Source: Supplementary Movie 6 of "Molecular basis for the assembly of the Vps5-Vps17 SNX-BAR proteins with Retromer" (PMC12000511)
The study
The authors use purified proteins, structural methods and yeast cells to examine how the Retromer complex and the sorting nexins Vps5 and Vps17 (together called SNX-BAR) interact and act on membranes.

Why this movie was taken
It is a specificity test for a cyclic peptide, RT-D3, that binds the Retromer subunit Vps29. There are no cells and no Retromer here. Artificial supported membrane tubes (5% PtdIns(3)P) on a coverslip are incubated with 100 nM purified, unlabelled Saccharomyces cerevisiae SNX-BAR complex and 300 µM of either RT-D3 or a scrambled control peptide. The frames carry no condition label, so which peptide is shown is unsure. Red is the lipid dye Texas Red DHPE, so brightness reflects the amount of membrane lipid; the protein itself is not visible. Single panel with two vertical red lines, apparently two tubes in one field. Spinning disc confocal, 0.5 Hz (one frame per 2 s), 0 to about 302 s; the printed clock is cropped and loses its first digit late on. Scale bar 2 µm.

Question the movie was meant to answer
How does the lipid signal along the tubes behave over time with SNX-BAR and the peptide present?

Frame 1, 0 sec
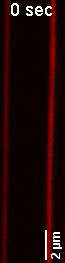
The system is a stripped-down mimic of an endosomal recycling tubule: two lipid tubes resting on glass, carrying PtdIns(3)P, the lipid that marks endosomes. In yeast, Vps5 and Vps17 pair through their curved BAR domains, dock onto this lipid through PX domains, and work with Retromer to build coats that draw membrane into cargo-carrying tubules. In other work, such BAR proteins can also polymerise without Retromer into scaffolds that squeeze a tube to a set width. Because tubes of this kind are usually thinner than the microscope can resolve, Texas Red DHPE brightness stands in for membrane area per unit length, and so for tube radius; a coated, constricted stretch should appear as a dim segment with sharp edges. RT-D3 targets Vps29, which is absent, so a specific peptide should leave SNX-BAR activity intact, as the scrambled control should.

At time zero both tubes are continuous, and the lipid signal runs smoothly along each, without dim segments, bulges or breaks, so no local constriction is evident yet. SNX-BAR is unlabelled and could already be bound sparsely. One tube is brighter, probably because it is wider, though a focus difference could contribute. The brighter tube also bows slightly, suggesting it is pinned to the glass only at intervals.

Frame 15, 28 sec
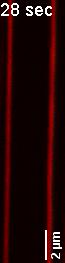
Neither tube shows a sign of SNX-BAR scaffolding yet. What changes is how the fainter tube sits: it behaves as a loosely held, flexible filament. Its lipid signal dips and blurs along the whole visible length at about 6, 14 and 22 s, recovering each time within a couple of seconds, and then climbs from 26 s to well above its starting level by 28 s. Over the same time the tube wanders sideways by only about 0.1 µm. Repeated, reversible blur together with dimming points to the tube bobbing out of focus and back, probably through thermal motion or flow between attachment points. A BAR coat should instead narrow one stretch and leave a persistent dim segment, which is absent.

The neighbouring tube stays continuous, evenly bright and nearly still, so it is the steadier readout of membrane radius. With the two tubes now much closer in brightness, my earlier suggestion that one is wider looks weak; focus probably explains most of the difference. Sparse, unlabelled SNX-BAR could still be bound without measurably constricting either tube.

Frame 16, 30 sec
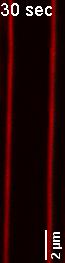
The fainter tube is still coming into view as it shifts, and SNX-BAR has not visibly remodelled either tube in these two seconds. The tube moves sideways along its whole length by up to about 0.1 µm toward the steadier tube, and its lipid signal rises by another tenth to a quarter, continuing the climb that began at about 26 s. Both changes run smoothly along the tube, so the likeliest cause is that it is settling toward the focal plane, perhaps toward the glass. Real membrane gain is less likely so fast and so evenly, although swelling of a tube this thin could not be resolved directly.

The other tube is essentially unchanged, and both remain continuous with no persistent dim segment. If SNX-BAR is bound, it has not yet assembled a scaffold dense enough to constrict either tube detectably. In other BAR-protein systems, scaffolds need a threshold density on the membrane before they squeeze it, so a lag at 100 nM protein would be plausible. The absence of constriction at 30 s therefore says nothing yet about the peptide.

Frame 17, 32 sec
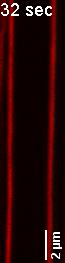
The swaying tube is still moving as a flexible filament, and SNX-BAR has not visibly reshaped it. Within two seconds its lower half swings about 0.1 µm toward the steadier tube while the upper part hardly moves, as expected if attachment points restrain it unevenly. The same lower part gains lipid signal, by almost a fifth, and so catches up with the upper part, leaving the tube about equally bright along its length. Brightening that accompanies the movement fits the lagging part settling into focus better than added membrane, and a constricting BAR scaffold would dim the tube instead.

A further lipid strand also becomes clear at the edge of the field beside the upper part of this tube, where there was only a trace before. It is probably a third loose tube drifting into view. The steadier tube barely moves, so whole-field drift cannot explain this; local flow or independent thermal motion could. The tubes lack persistent dim segments, so SNX-BAR constriction remains undetected.

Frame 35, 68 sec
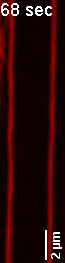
The swaying tube has stopped swaying and now lies as a nearly fixed filament, probably because it has settled onto contacts with the glass. Its lipid signal holds level from about 34 s, with none of the earlier fading. As it settles it takes on shallow bends only about 0.06 µm deep and several micrometres apart, which build up from 34 s and are essentially complete by 56 s. The steadier tube develops a bend of similar depth near its middle, mostly between 56 and 68 s. Both tubes may therefore carry a little slack between attachment points. SNX-BAR could contribute, because bound curved proteins can lower membrane tension, or lengthen a tube by narrowing it slightly. That is a guess: slack left by settling or flow would look similar.

Lipid still runs without a break along both tubes, with no lasting dim segment, so the bends are not evidence of a scaffold. The third strand remains at the field edge, with a brighter patch present from about 34 s and a little stronger by 56 s. Its persistence makes my suggestion of a loose tube drifting past less convincing; it may be anchored nearby.

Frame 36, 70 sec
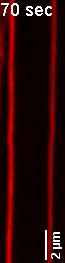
The swaying tube gains lipid abruptly, probably because a second, very thin tube has come to lie alongside it. Within two seconds its Texas Red signal rises by a little over 40% along the whole visible length. The combined filament also becomes slightly wider, and the added lipid is centred about 0.1 µm to one side of the original axis, toward the steadier tube, all along the tube. A return to focus should sharpen the tube in place, and inflow from a membrane reservoir should brighten it on its own axis. A neighbour settling too close to be resolved explains the gain, the widening and the shift together. The two tubes cannot be separated here, so this stays an inference.

The change is not SNX-BAR constriction, which would dim one stretch and spare its neighbours. The shallow bends keep their shape. The steadier tube and the third strand change no more than they usually fluctuate, so neither is seen supplying the lipid, and a shift of the whole focal plane is unlikely. No tube shows a constricted segment, so any bound SNX-BAR remains undetected.

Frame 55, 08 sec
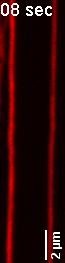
By about 108 s (the clock has lost its leading 1), SNX-BAR has still not visibly constricted either tube. The brighter tube keeps all of the lipid it gained at 70 s, and its slightly shifted position, so the gain was a lasting addition and not a passing focus change. That supports a second tube lying alongside it. Its shallow bend keeps the same shape and depth throughout. A bend that stays put for nearly 40 s suggests slack held between fixed contacts with the glass more than free thermal swaying, although bound SNX-BAR lowering membrane tension remains a possible guess.

The steadier tube is now clearly the dimmer of the two, mainly because its neighbour gained lipid. Its own signal has slipped by only about 5% since the start, smoothly along its length. Slow bleaching could account for that; slight uniform narrowing by sparse protein cannot be excluded. The third strand flickers but persists, which supports its being anchored nearby.

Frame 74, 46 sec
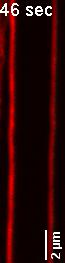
By about 146 s, SNX-BAR has still not produced a lasting constriction on either tube. Lipid runs unbroken along both. The brighter tube becomes only slightly less even, and an abrupt brightness step in its upper half is probably a compression edge, not a coat boundary. A stretch about 0.4 µm long near the middle of the steadier tube is about a quarter dimmer than at the start toward the end of the interval, too short and too slight to call a patch yet.

The shallow bends on both tubes do not change in depth or shape, so the tubes remain held by the same contacts and no further slack appears. The steadier tube is perhaps 4% fainter than at 108 s. Bleaching or sparse protein narrowing it evenly could contribute. SNX-BAR may be below its threshold density, or may coat the tubes so evenly that no boundary shows; unlabelled protein cannot distinguish these. A lag of more than two minutes is not by itself abnormal: in the paper's tagged-protein movie with the scrambled peptide, Retromer and SNX-BAR patches also narrow the lipid visibly only from about 130–150 s.

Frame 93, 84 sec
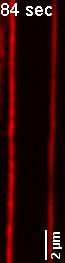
The steadier tube now shows the first lasting constriction, which is what a nucleating SNX-BAR scaffold should look like. Below its middle, a stretch drops to about 70% of its starting lipid signal by 160 s and about 60% by 184 s. It lengthens over that time from about 1.2 to 1.8 µm. Membrane to either side keeps its signal, so bleaching and a general focus change are unlikely; because lipid tracks tube radius, this stretch has probably been narrowed. A second dim stretch is just starting in the upper part of the same tube at about 184 s. Pearling could also begin as local thinning, so the identity of the constricting agent remains an inference.

The brighter tube grows uneven more gently. Several short stretches dim by up to a quarter, including one near its lower end and one near its middle, with abrupt edges that compression may exaggerate. If two tubes lie here side by side, an unconstricted partner would dilute the dimming. Its shallow bends stay as they were, so they do not explain the new pattern.

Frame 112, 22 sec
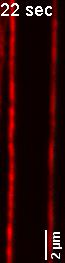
Constriction is spreading along the steadier tube in the way SNX-BAR scaffolds should grow. The dim stretch that appeared below its middle lengthens slightly, to about 2 µm. The one in its upper part opens from about 188 s and reaches roughly 1.5 µm, growing mainly along one direction. A third, near the middle, opens after about 205 s and reaches a similar length. All three sink to about 55–65% of the starting lipid signal, while the membrane between them brightens a little. Local narrowing that pushes fluid lipid into neighbouring uncoated membrane explains both changes. In a related study, yeast SNX-BARs formed coats on such tubes at 100 nM without Retromer (PMC13043683), so this is plausible here, although the protein is unseen.

The brighter tube also breaks up into dim and bright stretches, roughly 1–3 µm apart, more noticeably from about 204 s. Its dim stretches are shorter and shallower, and some flicker. If this is two tubes lying together, partly offset constrictions would mask one another. Spontaneous pearling remains an alternative. No tube breaks.

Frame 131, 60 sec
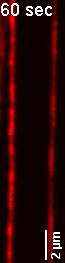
The constrictions on the steadier tube keep spreading, which strengthens the case that SNX-BAR is scaffolding it in patches. Between 222 and 260 s the upper dim stretch lengthens from about 1.6 to 2.2 µm and the middle one from about 1.5 to 2 µm, while the third has nearly stopped at about 2.2 µm. They deepen only slightly, and all three converge on about 55% of the starting lipid signal. A shared floor with moving boundaries fits a protein coat that sets one tube width and extends at its ends. The bright stretches between them, roughly 4 µm apart, keep gaining lipid as they are shortened.

The brighter tube keeps most of its bright stretches where they were at 222 s, and the gaps between several of them become more distinct, some lengthening to about 0.8 µm. Its upper part, fairly even before, divides from about 234 s into short bright and dim stretches, though these still flicker. Patterning that holds its place for nearly 40 s makes flicker or passing focus changes a weaker explanation. Pearling is not excluded, but it predicts neither a common floor nor steady lengthening as readily. Neither tube breaks.

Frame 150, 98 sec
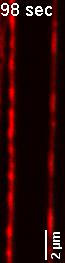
The scaffold-like stretches on the steadier tube have largely stopped growing in depth, and the displaced lipid collects in the membrane between them. The upper dim stretch extends a little further, from about 2.2 to 2.6 µm; the lowest stays at about 2.1 µm. All three remain at about 55% of the starting lipid signal, as expected of a coat that holds one width. The swelling at the lower end gains lipid mainly between about 272 and 286 s and ends more than 40% brighter than at 260 s, as a compact, tapered shape, and the other swellings gain more modestly. They lie roughly 4 µm apart, with one small bead within a dim stretch and thin membrane continuous throughout. Bleaching cannot brighten a spot and a focus shift should affect more of the tube, so local lipid gain is the better reading; its source may include membrane beyond the visible length.

The brighter tube keeps its beaded pattern, with small exchanges between neighbouring beads and slightly longer gaps.

Probably SNX-BAR is constricting both tubes in patches and incompletely, with no scission visible. That would be expected if the peptide spares SNX-BAR, but without a condition label this movie alone cannot establish RT-D3's specificity.

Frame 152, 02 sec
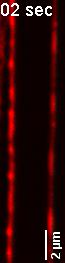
The membrane ends the recording patterned but unbroken, with no net remodelling in these last four seconds. On the brighter tube, a long bead in the lower half shows its lipid peak about 0.5 µm further along at 300 s than at 298 s. That bead has two weak maxima that have already alternated in strength over the preceding seconds, so this is probably flicker, or lipid sloshing within an uncoated stretch, and not a boundary moving. The dim gap beyond it brightens briefly and falls partway back, within its usual fluctuation.

The steadier tube's swellings, about 4 µm apart, and the thin stretches between them hold their places and their depth. Stable thin segments with a common lipid level fit patches of SNX-BAR scaffold that have reached a set width. Pearling remains an alternative without visible protein or a protein-free control. Neither tube is severed by 302 s, so constriction alone has not led to scission here, and the peptide's effect stays unresolved.

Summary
Vps5–Vps17 SNX-BAR docks on PtdIns(3)P and can polymerise through its curved BAR domains into scaffolds that narrow membrane tubes; in related work yeast SNX-BARs formed coats on such tubes at 100 nM without Retromer (PMC13043683). Here only lipid is visible, so constriction must be inferred from lost Texas Red signal. The fainter tube bobs in and out of focus until about 32 s, then lies still with shallow bends about 0.06 µm deep that form by 56 s and persist at least to 184 s. At 70 s it gains a little over 40% in lipid signal within two seconds, probably because a second tube settles alongside. Both tubes stay mostly smooth to about 150 s. On the steadier tube a lasting dim stretch then opens at about 155–160 s, followed by others from about 188 and 205 s. They lengthen to roughly 1.7–2.6 µm and all level off near 55% of the starting lipid signal, while the membrane between them swells. The brighter tube becomes beaded more gradually, with shorter gaps. Neither breaks by 302 s. Patchy SNX-BAR scaffolding that displaces lipid into uncoated membrane is the best reading; pearling is less likely but not excluded.

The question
The movie answers the descriptive question clearly, and the mechanistic one only partly. With SNX-BAR and a peptide present, lipid along the steadier tube is even to about 150 s and then divides into spreading thin stretches and bright swellings. That is the pattern expected if SNX-BAR still constricts tubes despite the peptide. The paper's tagged-protein movies support the reading: with scrambled peptide, lipid dims just where SNX-BAR and Retromer patches form, from about 130–150 s, whereas with RT-D3 both proteins stay spread out and lipid stays nearly even for 600 s. If this movie shows RT-D3, the peptide would not block SNX-BAR scaffolding itself, and its inhibition in the other movie would act through Retromer. The peptide is unidentified here, though, and the protein is unseen, so matched, labelled and protein-free movies are still needed.

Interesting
First, three separate thin stretches on the steadier tube converge on the same lipid level and spread with little further deepening. A coat with one preferred width predicts this; simple pearling does so less readily. Confidence is moderate; image labelled Vps5–Vps17 on the same tube and calibrate its radius.

Second, the upper gap lengthens by about 1.7 µm in its first minute, then slows, and the lowest gap nearly stops by 200 s. Displaced lipid widens the flanking membrane, and wider membrane costs more work to squeeze; in related work excess Retromer let SNX-BARs constrict wider tubes (PMC13043683). Growth may therefore stall here for lack of Retromer, although depleted protein or glass contacts could also stop it. Confidence is low; add Retromer after growth stalls.

Third, the brighter tube may be two tubes. Its sudden gain at 70 s is off-axis and permanent, and its late gaps hold roughly twice the lipid of those on the steadier tube, as two constricted tubes side by side would. This would also make its 1–2 µm bead spacing unsafe to compare with the 4 µm spacing next door. Confidence is moderate for the added tube, low for both being coated; super-resolution imaging would separate them.

